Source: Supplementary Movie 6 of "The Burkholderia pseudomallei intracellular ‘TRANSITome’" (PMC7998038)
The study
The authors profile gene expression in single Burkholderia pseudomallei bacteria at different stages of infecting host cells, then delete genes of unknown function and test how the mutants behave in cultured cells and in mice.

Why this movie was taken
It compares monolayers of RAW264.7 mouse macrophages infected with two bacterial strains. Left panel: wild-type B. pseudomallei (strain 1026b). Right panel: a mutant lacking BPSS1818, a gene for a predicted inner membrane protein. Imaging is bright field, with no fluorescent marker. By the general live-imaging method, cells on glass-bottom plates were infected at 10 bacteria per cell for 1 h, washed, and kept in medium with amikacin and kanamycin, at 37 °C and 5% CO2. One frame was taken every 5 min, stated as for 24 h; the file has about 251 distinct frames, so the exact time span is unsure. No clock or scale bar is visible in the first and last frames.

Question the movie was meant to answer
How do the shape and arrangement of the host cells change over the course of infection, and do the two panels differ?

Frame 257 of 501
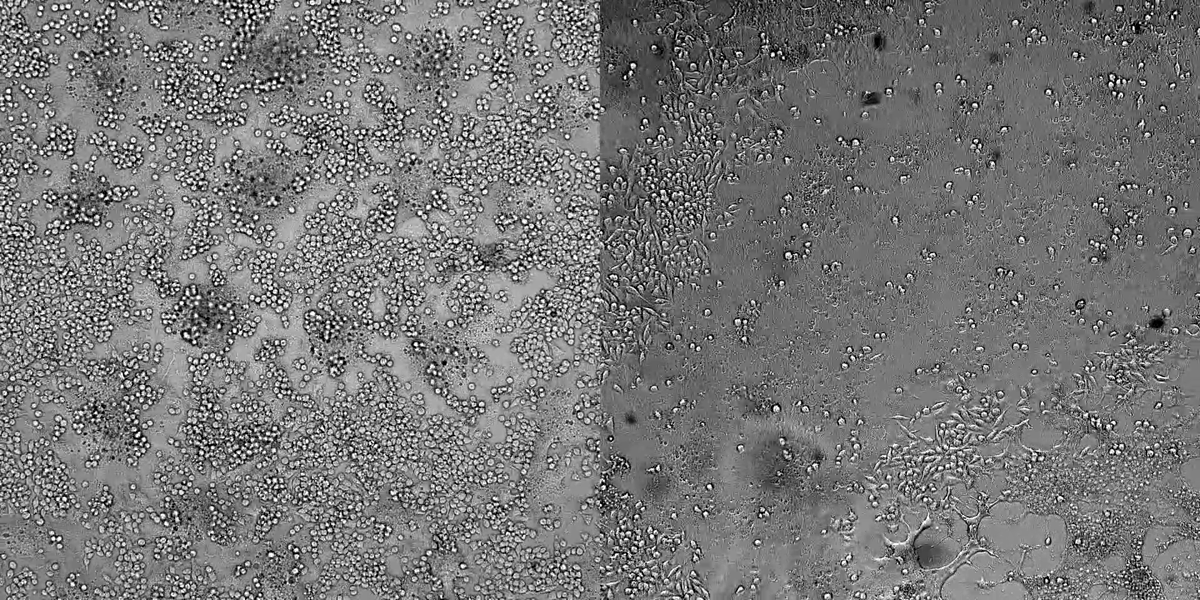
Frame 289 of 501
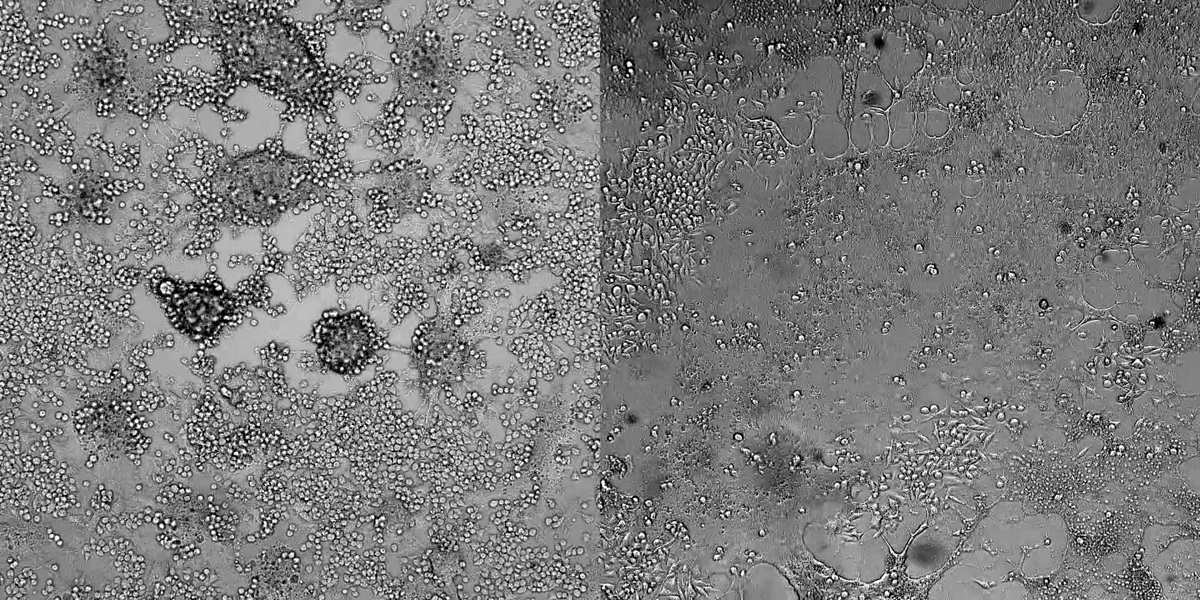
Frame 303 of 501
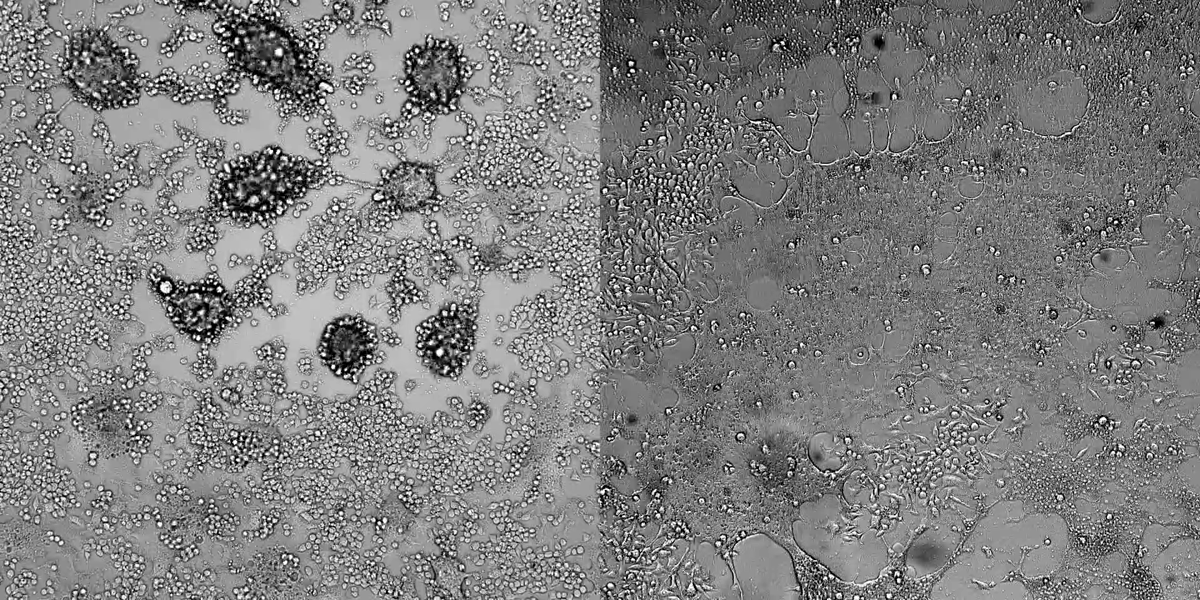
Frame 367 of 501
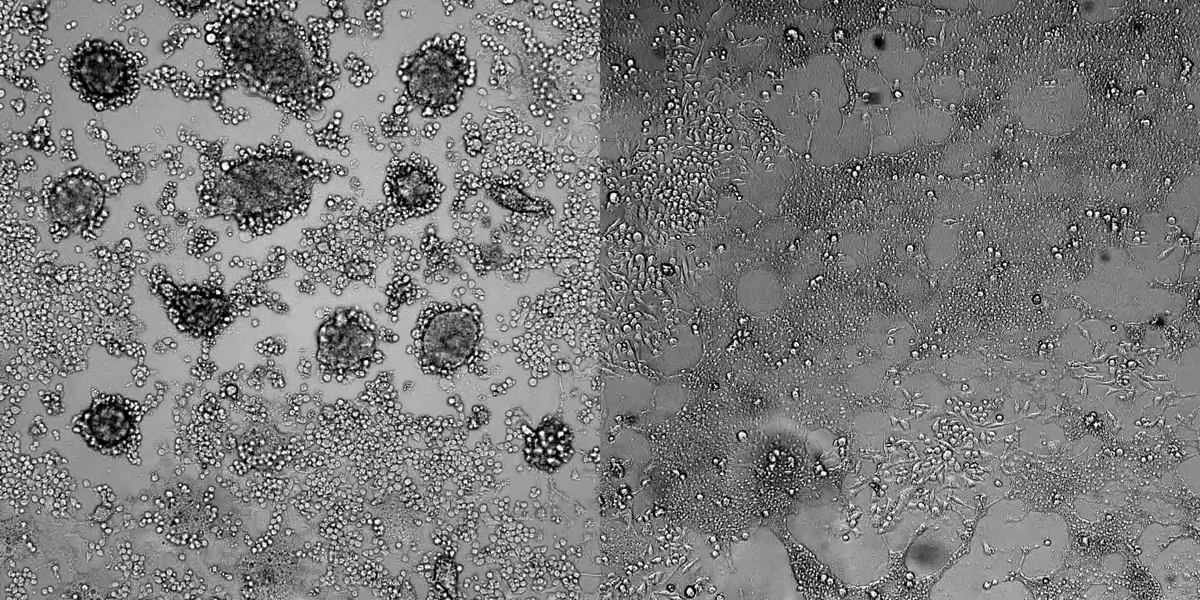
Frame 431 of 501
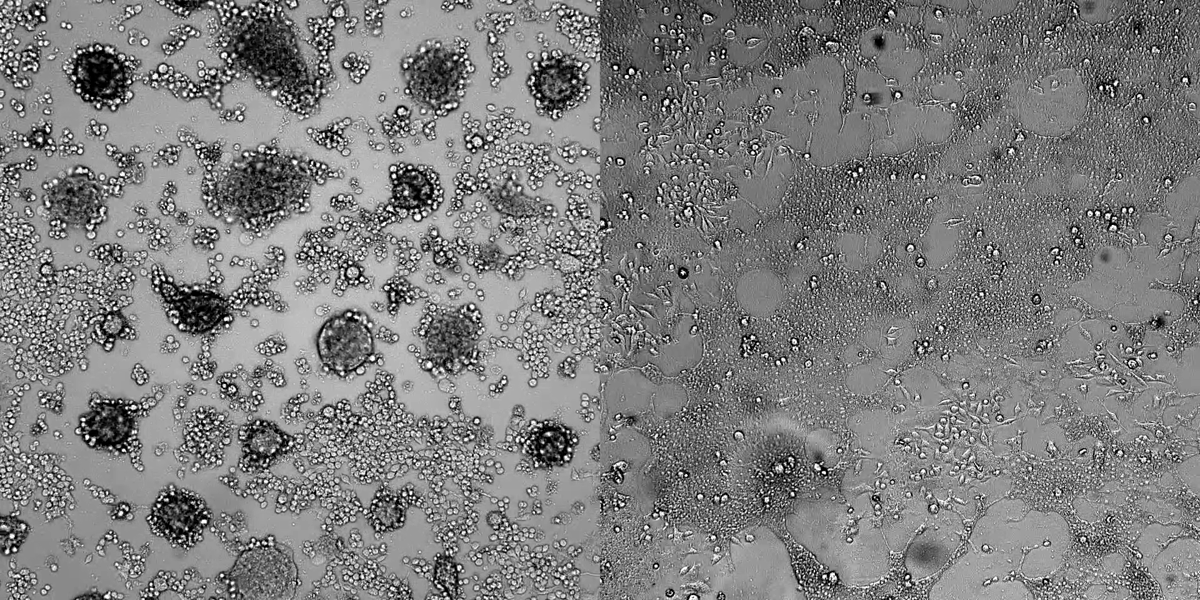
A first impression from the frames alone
Movement stops as a front crosses the fused sheet, and bright hole rims vanish within a few images. Holes beside the spindle strip have strong bright edges at frame 329, but these are almost gone at 343, and the holes stay the same size afterwards. The earlier notes place a pulse of rearrangement at about 307 in the far half and 327-331 at the strip. Spindle cells alongside keep their contrast, which argues against a focus change. Inference: one connected cytoplasm may pass a failure signal, such as ion influx, calcium or ATP loss, from region to region. Patches of similar infection age failing in sequence could look alike.

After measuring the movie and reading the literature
A collapse front crosses fused infected macrophages
In the one movie of a macrophage sheet fused by mutant Burkholderia, movement fades first, and roughly an hour and a half later a second change, turning the cytoplasm grainy, raising bubbles and fading hole edges, appears almost at once on the right and then advances leftward across the rest of the sheet.

What is missing comes first. There is one front, in one sheet, in one movie; no marker of death, calcium or energy; and no independent repeat, since Movie 2 re-uses the wild-type panel.

The right-hand panel shows macrophages infected with the BPSS1818 mutant fusing into one thin sheet full of holes. The first reader saw movement stop and bright hole edges vanish as a front crossed it. A front is there, but these are two steps. Movement fades first, from about frame 272 on the right to 304 on the left. About 36 frames later, roughly 90 min, a sharper change follows. The right third changes nearly together at frames 308-310; a front then advances leftward, 316-322 in the centre and 330-332 at the left. It could be timed in 174 of 496 mid-sheet tiles.

As it passes, cytoplasm breaks into bright grains and pale blebs swell at hole borders. Rim fading is plain to the eye, but measured firmly in only 1 of 3 holes: one other fell just as a compression keyframe occurred, and one did not fall. Timing rim loss by position gave no significant trend. The frame is stable, and debris and unfused spindle cells keep their contrast, so focus change is unlikely.

Blebs after arrest suggest membrane failure; that is inference. Does a signal travel? Position against time is nearer a straight line than diffusion. Fusion age predicts front time poorly, 0.21 over 254 tiles. Two early fusion centres, smooth at frames 101 and 107, peaked at 309 and 333, but the first has an almost equal second peak at 331, so this single pair is suggestive only. A fixed-delay echo of the earlier arrest is not excluded, nor is an unseen gradient in bacterial load. I put a spreading signal at 40%, an echo at 30% and age or load at 20%; the carrier is untested.

The source paper reports the stretched sheet and its failure to collapse, not this. The nearest paper I opened describes 'focal, synchronized' death of B. thailandensis giant cells in hourly images; I could not see its videos. Rupture of viral syncytia, arrest before lysis in single cells and constant-speed death waves across unfused cells are known. What remains new is the measured order and delay in this sheet. Nothing ties it to loss of BPSS1818: wild-type giant cells round up, which prevents a like-for-like comparison, and in Movie 2's mutant patch movement fell and then returned. A death dye with a cut across the sheet would decide.

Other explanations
1. Fixed-delay echo of the earlier arrest, 30%. For: arrest and front times correlate 0.72-0.75; median lag 36 frames. Against: correlation 0.05 once position is removed; lag spread 26-44 frames. Noisy arrest timing could cause both; not excluded.
2. Patches of similar fusion or infection age, 20%. For: uneven plating; right third fails together; fusion time correlates with arrest (0.32, n=994) and weakly with front (0.21). Against: smooth crossing of fusion centres and one equal-age pair about an hour apart, itself ambiguous. Bacterial load is invisible.
3. Gradient from outside the field (medium, drug, toxin), 5%. Unfused neighbours are unchanged but may be less sensitive.
4. Mechanical relaxation without death, or imaging artefact, together 5%. Blebs and lasting grain change, steady debris and progress away from the keyframe argue against.

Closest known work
Nearest, PMC8262894 (opened at passages): B. thailandensis giant cells in mouse macrophages lacking death-pathway genes 'underwent focal, synchronized cell death', hourly videos with propidium iodide. Same: collective late death of Burkholderia giant cells. Differs: species, host genotype, hourly sampling; no front or two-step timing in the passages read. I could not view its videos, which might show one. Left as new: only the measured ordered front and its delay after arrest, in one sheet.
PMC5682879 (opened): single macrophages in pyroptosis stop moving, then lyse within minutes. Same order; no spread, much shorter delay.
PMC8384103 (opened): viral-spike syncytia bubble and rupture by caspase-9/GSDME; no front in the passages read.
PMC11639682 (opened): ferroptotic waves cross separate cells at constant 5.5 um/min; unfused cells, known mechanism.
PMC3953413 (opened): B. pseudomallei macrophage death pathways; passages returned gave nothing on giant-cell death order.
PMC4077104 (abstract only): giant-cell counting assay.

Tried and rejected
Artefact tests: keyframe, drift, focus do not explain the front. Fusion-age clock: disfavoured, not excluded. Diffusion from one start line: worse fit. Wild-type panel with the change-point detector: no gradient, but cells moving there also trigger it. Movie 2 as repeat: wild-type half re-used. Rim timing by position: not significant. Site-by-site peaks: 2 of 6 ambiguous. A check failed on syntax and was rerun as 33. Not run: the front detector on Movie 2's mutant half (call limit). Cannot be run: death dye, calcium, ATP, cutting the sheet.

